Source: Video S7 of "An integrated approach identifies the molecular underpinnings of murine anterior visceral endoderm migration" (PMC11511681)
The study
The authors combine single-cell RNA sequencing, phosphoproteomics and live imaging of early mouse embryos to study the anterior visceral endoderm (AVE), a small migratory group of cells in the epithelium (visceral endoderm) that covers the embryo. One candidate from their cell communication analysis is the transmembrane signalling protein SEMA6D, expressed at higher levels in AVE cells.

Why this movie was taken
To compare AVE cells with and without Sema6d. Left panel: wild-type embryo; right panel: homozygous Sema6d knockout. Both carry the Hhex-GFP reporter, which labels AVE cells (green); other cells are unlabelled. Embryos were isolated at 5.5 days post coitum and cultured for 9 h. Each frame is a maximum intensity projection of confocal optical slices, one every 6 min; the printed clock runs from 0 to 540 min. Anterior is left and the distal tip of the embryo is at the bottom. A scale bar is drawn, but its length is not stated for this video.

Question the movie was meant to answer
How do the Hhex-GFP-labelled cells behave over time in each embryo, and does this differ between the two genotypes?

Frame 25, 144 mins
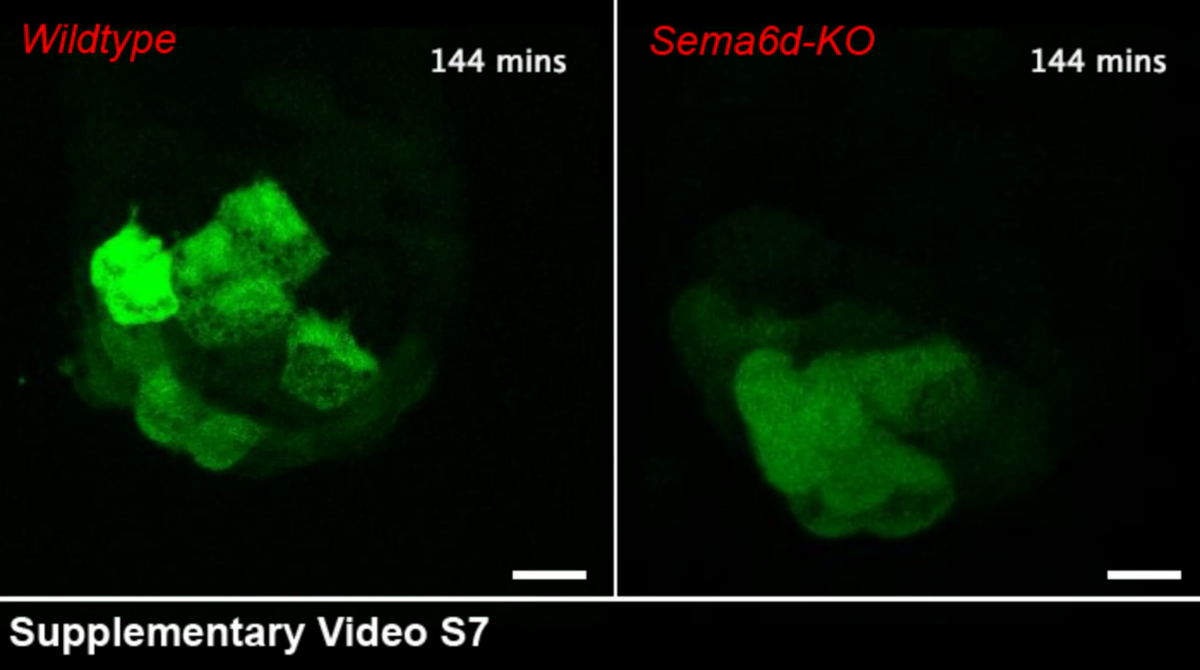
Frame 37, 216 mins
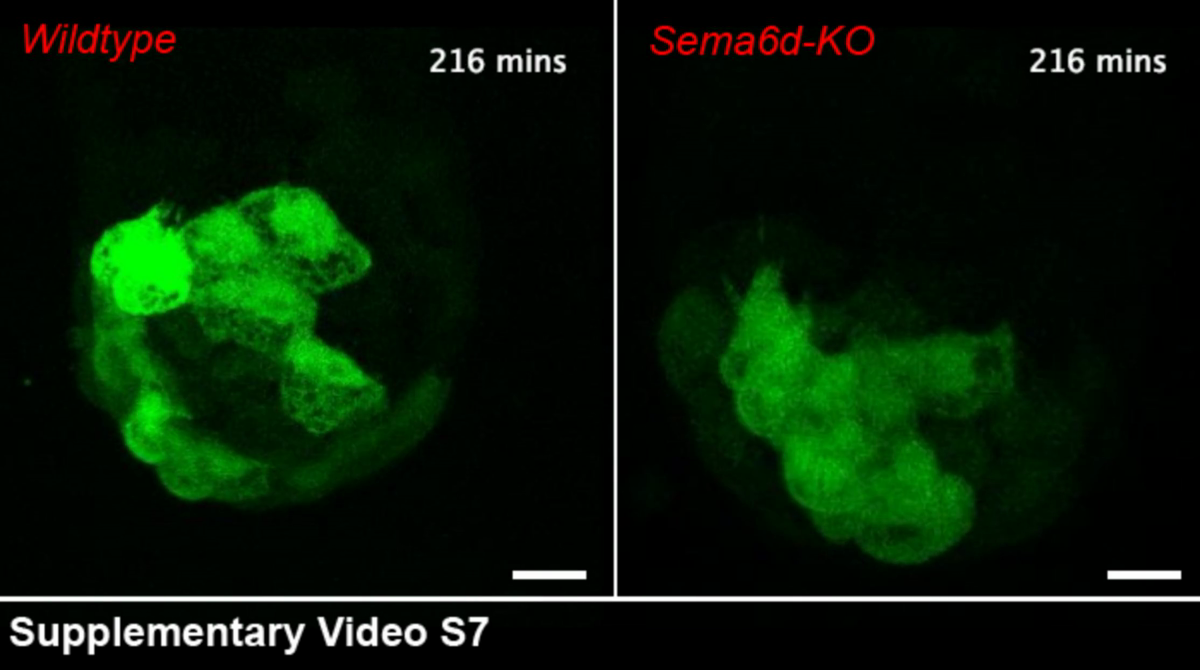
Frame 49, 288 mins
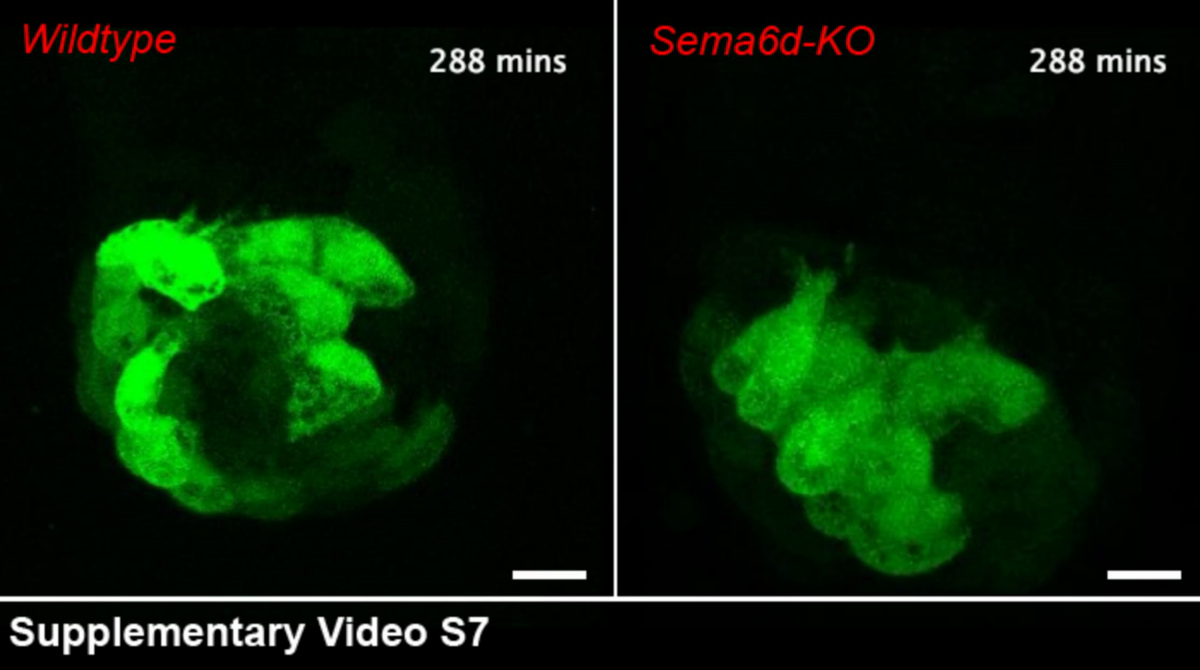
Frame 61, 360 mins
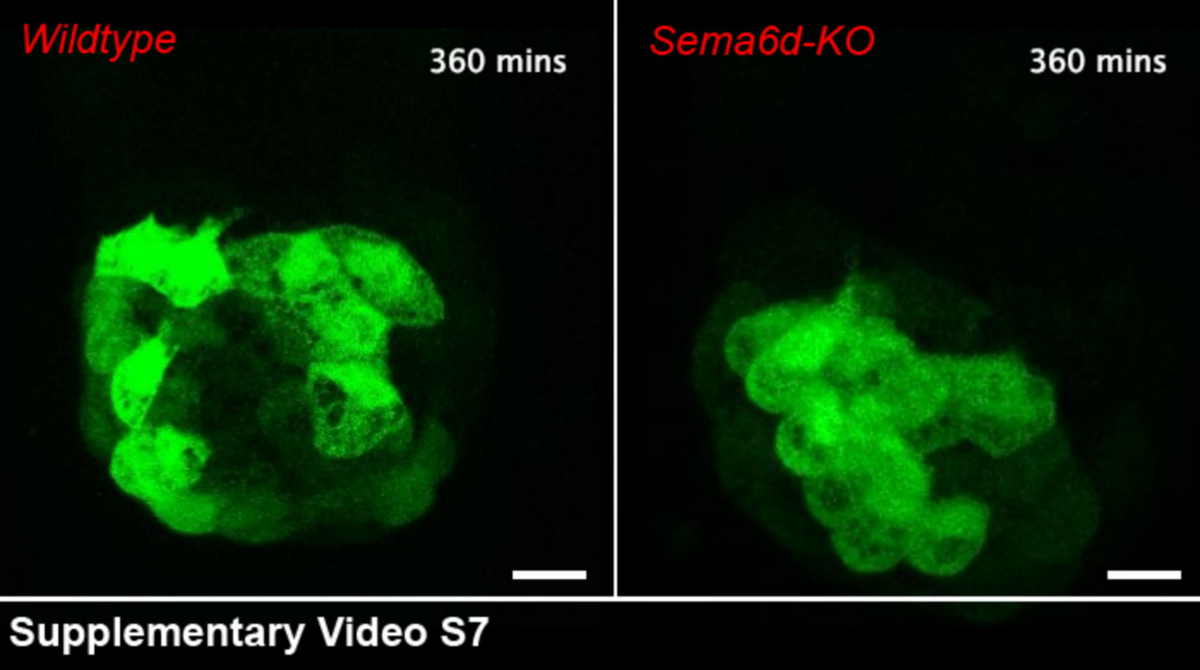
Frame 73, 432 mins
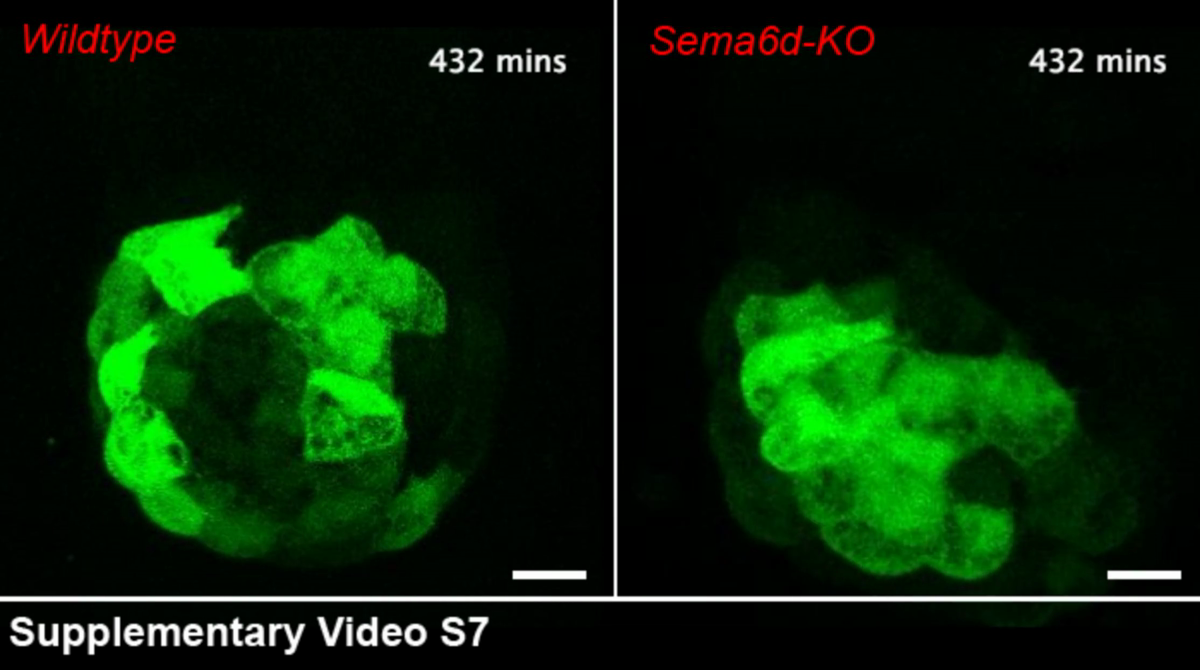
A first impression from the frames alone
GFP-poor vacuoles sit on one side of the cell, mostly the rear, for hours. Seen: the lateral cell keeps a dense GFP-rich domain on its proximal side and a reticulated, vacuole-filled domain on its distal side from about frame 16 to the end, through shape changes and apparent loss of its neighbours. In frames 19-34 the leading lateral neighbour also has its vacuoles toward its distal or lateral edge, and the leader's small vacuoles often lie along its rear margin. Established: visceral endoderm has apical endocytic vacuoles. Inference: these could be planar-polarised toward the rear, which would give a front-rear axis that persists after net advance stops. The main alternative is geometric: a tilted cell would project its apical vacuoles to one side and its thick nuclear region to the other. Consistent tilt would itself be informative about crawling.

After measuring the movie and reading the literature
Migrating embryo cells look two-zoned: dense front, vacuolated rear
In one normal mouse embryo, four AVE cells chosen by eye look dense toward the top of the embryo and vacuole-filled toward the tip, which may simply show that the cells lean, as such migrating cells are already known to do.

Whether the vacuoles lie at the rear or merely at the top of a leaning cell cannot be tested here: the movie is a projection, without nuclear or membrane markers.

What is seen is a two-zone cell. The lateral wild-type cell has a dense part above and a dim, hole-filled part below. Its dim pole stays 91-140 degrees (90 = distal) in 12 of 12 keyframes over about 6.8 h, and clipping is slight until late. Neighbours share the look at frames 16-17: 4 of 6 outlined regions have mean axes within 25 degrees of distal, and 18 of 19 cell-frames at frames 16-36 lie within 45 degrees. These cells were chosen by eye in one embryo, and the two comparison regions have two frames each.

Direct tests of the holes are weaker. In the lateral cell their centroid lies distally in 12 of 12 keyframes but is significant in none. Fine texture is higher distally in only 5 of its 12 frames, and in 16 of 27 cell-frames overall. So dense versus dim is measured; vacuoles on one side is a visual judgement. The saturated leader was not scored.

The likeliest reading is ordinary. Visceral endoderm vacuoles lie on the apical side of the nucleus, and some near-profile knockout cells show holes on their outer rims. Migrating AVE cells are known to lean with their basal surfaces anterior to their apical ones. A projection would then show a dense front and vacuolated rear. Curvature alone, in an unpitched embryo, fits worse: 15 of 19 cell-frames are closer to distal than to outward, 3 are closer to outward and 1 ties. A pitched embryo could remove that difference.

'Rear' is borrowed for the lateral cell: it makes no net proximal advance after frame 16. The persistence of its axis is the most interesting part, since earlier work describes cells becoming cuboidal at the end of migration, but it is one cell. Video S8 has a few two-zone cells with mixed directions, so it does not repeat a common axis.

I found no mention in the source text searched or in Figure 6, Figure 4, lower Figure 1 or Fig S6. Other figures were not opened. What is left beyond the known lean is a vacuole-marked view of it. One check of mine fails: the test for repeated frames included the printed clock, and frames 11 and 12 look identical. Re-slicing the original stacks of these four cells would decide.

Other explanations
1. Viewing geometry without active tilt (about 30%). For: columnar cells on the dome show apical ends distally; a pitched embryo would give all cells one common direction; E often fits outward (12-50 deg); S8's lowest cell and knockout rims point outward. Against: A, C and D mostly do not fit the unpitched model; some late upper-row cells have holes pointing inward by eye. Not excluded.
2. True planar front-rear placement of vacuoles (about 10%). For: roughly parallel axes in four cells; persistence in A. Against: no datum separates it from tilt; A makes no net proximal advance; S8 directions are mixed.
3. Overlapping cells or display clipping (about 5%). For: sharp edge of A's dense zone after about frame 52, close neighbours. Against: present with no saturation at frame 16, and still there when A stands apart at frame 91.

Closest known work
Nearest: PMC2914637 (Rac1, 2010; opened at passages): migrating AVE cells tilted basal-forward, snail-like with a long basal lamella, cuboidal at the end. Same: front-rear offset of apical and basal ends in Hex-GFP cells. Left as new: only a vacuole-marked version of that offset, and its visible persistence in one cell (A).
PMC8481250 (V-ATPase, 2021; opened at passages): Lamp2-positive apical vacuoles in VE; no planar axis in the passages read.
PMC4216468 (review; opened at passages): columnar AVE cells with basal projections in the migration direction.
PMC3042994, PMC5450328, PMC9751397 (opened at passages): no vacuole asymmetry found.
PMC6629654 and PMC8171381: search summaries only.

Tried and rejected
Per-frame hole-centroid test: 0 of 12 significant. Texture test: 16 of 27 distal-high, only 5 of 12 for A. Knockout axis: too blurred and overlapping. Migration-direction test for A: growth, drift and possible rotation make 'rear' ambiguous. Clipping rejected as the cause for frames 16-76. Repeated-frame check invalid because the hashed area included the clock.

